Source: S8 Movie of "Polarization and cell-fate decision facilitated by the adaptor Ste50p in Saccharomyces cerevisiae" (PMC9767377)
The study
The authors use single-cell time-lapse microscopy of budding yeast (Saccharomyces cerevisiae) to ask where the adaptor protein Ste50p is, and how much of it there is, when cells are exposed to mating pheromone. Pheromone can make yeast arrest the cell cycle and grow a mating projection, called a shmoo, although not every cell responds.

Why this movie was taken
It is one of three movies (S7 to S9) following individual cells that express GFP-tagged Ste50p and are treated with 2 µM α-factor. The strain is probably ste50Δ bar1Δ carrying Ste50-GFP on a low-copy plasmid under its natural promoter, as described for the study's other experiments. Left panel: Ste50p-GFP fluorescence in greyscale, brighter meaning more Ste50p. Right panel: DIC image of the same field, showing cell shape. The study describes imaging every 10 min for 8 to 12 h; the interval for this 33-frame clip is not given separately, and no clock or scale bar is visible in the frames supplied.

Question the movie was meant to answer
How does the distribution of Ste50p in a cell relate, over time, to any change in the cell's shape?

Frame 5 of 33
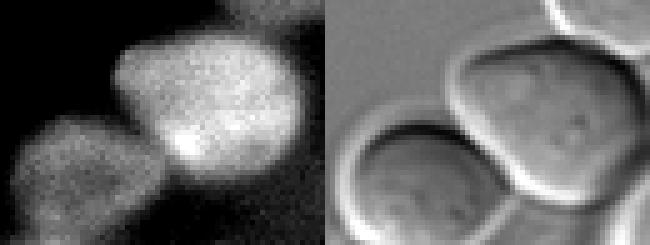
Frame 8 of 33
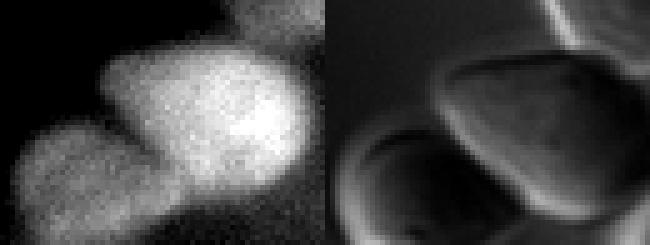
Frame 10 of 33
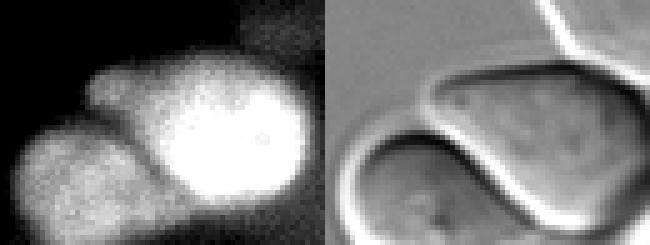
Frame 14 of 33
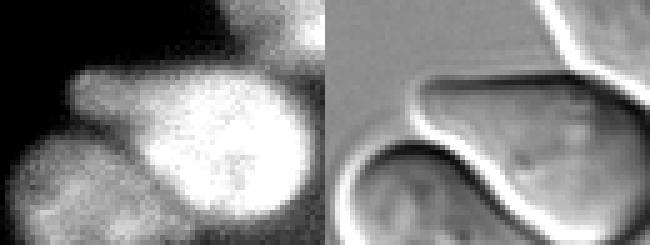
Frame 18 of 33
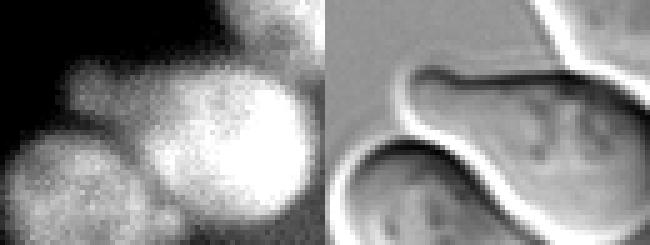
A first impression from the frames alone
Ste50p returns to the growth site in roughly regular pulses during outgrowth. Frames: tip enrichment appears as a crescent in frame 2, a sharp spot in 4, a faint spot in 7, a spot and knob in 9-10, a bright end in 12, a cap in 15-16 and a faint knob in 19, with weaker or even signal between. The gaps are about 2-4 frames. Known: pheromone signalling and Cdc42 polarity both contain feedback loops, and polarity clusters can assemble and disperse. Inference: Ste50p recruitment may be pulsatile while growth runs steadily, so membrane addition may average over pulses or continue between them. Only about seven weak events are seen, close to the sampling limit, so random fluctuation or focus could imitate a rhythm.

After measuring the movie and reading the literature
Signalling protein flickers irregularly at yeast growth tip
In one yeast cell growing a mating projection, the adaptor Ste50p forms a clear bright spot at the tip in only a few frames, with no detectable regular timing, and the source paper already describes such patches coming and going.

Tests that would decide the cause, fast z-stacks with a free cytosolic marker, cannot be run on these files. The rhythm test could be run and came out against the claim in 0 of 3 cells.

When yeast sense mating pheromone they extend a projection, and the adaptor Ste50p can gather at its tip. The first reader proposed that in S8 it returns in roughly regular pulses while growth is steady.

What is seen: of the reader's seven events, three stand clearly above shot noise (frames 4, 9 and 16; z=11.9, 5.0, 10.1), two are marginal (2, 12) and two are not above local signal (7, 19). From about frame 15 a bulb is visible in DIC, so the later knobs, including frame 16, may partly be shape. Frame 13 also scores but was not listed. The tip/shaft ratio looked ten times noisier than shot noise, but adding a 0.5-0.7 px tip-position error brings reduced chi-square to 1.41, so that fluctuation is not secure. Other perimeter sites reach at least the tip's rim brightness in frames 1-8.

Rhythm: S8 p=0.40, S7 p=0.17, S9 p=0.63. Eighteen percent of random series are as evenly spaced as the reader's events. Event frames do not have higher ratios than other frames (p=0.60). Power is modest, 0.66 for a 3-frame cycle of amplitude 0.2, so pulses are unproven rather than excluded. The ratio does not predict the next tip advance (p=0.65).

Other movies: S7 has intermittent spots (frames 6-7, 14, 16) at uneven gaps. S9 keeps its spot in 14 of 14 frames examined. Intermittency is therefore not universal even among these three cells.

Best reading: a small, weak patch, real in some frames, is caught irregularly by one thin plane every ten minutes. Dispersal, wandering and focus remain untested as causes; an edge-sharpness proxy did not explain the ratio (p=0.14).

The source paper already holds the substance. It says patches engage and disengage at the growing tip and likens this to Bem1p 'oscillatory' behaviour. Figure 3Bi plots what appears to be this cell's tip signal, dips included, beside smooth growth. Figure 2 shows patch gaps; Figure 1 shows stills only. Among other papers opened, erratic polarity-site assembly is known in mating yeast, while a wild-type polarisome marker imaged every 10 s looked relatively static. Only a regular period would be new, and these data do not support one.

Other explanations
1. Regular recruitment pulses every 20-40 min. For: event gaps of 2-4 frames; spectral peak 3.8 frames. Against: 0 of 3 cells show significant rhythm; interval regularity within chance; S9 occupied in 14 of 14 frames. Low power, so not excluded. About 4%.
2. Faster turnover (seconds to minutes) aliased by 10-min sampling. For: polarity sites in mating yeast assemble and disassemble erratically. Against: 10-s imaging of the wild-type polarisome marker Pea2 looked relatively static; unresolvable here. About 30%, nested within the best explanation.
3. Focus, tip-position error and geometry alone. For: chi-square 1.41 with jitter included; DIC bulb from frame 15; DIC anomaly in frames 7-8 at a low ratio. Against: compact spots in frames 4 and 9; focus proxy not significant. About 20% as sole cause of all events; likely for frames 15-19.
4. Pixel noise: unlikely for frames 4, 9 and 16; sufficient for 7, 10, 15 and 19.
5. Pulses coupled to growth steps: ratio vs next tip advance rho=-0.11, p=0.65; no support.

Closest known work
Nearest opened: PMC9767377 (source): same protein and apparently the same cell; engagement/disengagement and comparison with oscillatory Bem1p. Left as new would be only a regular period during outgrowth, which the data do not support.
PMC10569529 (opened, passages): erratic assembly-disassembly of Cdc42 polarity sites in mating yeast before stabilising; same kind of dynamics, different protein and phase.
PMC8824340 (opened, passages): 10-s imaging of Pea2-GFP in alpha-factor shows a relatively static wild-type polarisome; speaks against generic tip pulsing.
PMC7464287 (opened, passages): model of 4-6 min Cdc42 tip oscillations in fission yeast, citing transient oscillation in budding yeast; faster than this sampling.
PMC10522335 (abstract only): alternating oscillatory SofT/MAK-2 recruitment and growth in interacting hyphae; true rhythm, different organism and context.

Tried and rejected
First edge tracker lost the tip after about frame 20; replaced by a tracker held to hand-set starting positions. Tip/body ratio not used because the body is clipped. Spectral and autocorrelation tests on S7, S8 and S9, and peak-interval and event-versus-non-event tests on S8, gave no rhythm. The first claim that the ratio varies ten times more than noise was withdrawn once position error was added. Ratio vs focus proxy and ratio vs tip advance: no significant relation. Frame 18 hotspot rejected as off-tip. Tests not possible: fast z-stacks, free cytosolic marker. S1-S6 not opened. Original Bem1 oscillation paper not found in the open set.

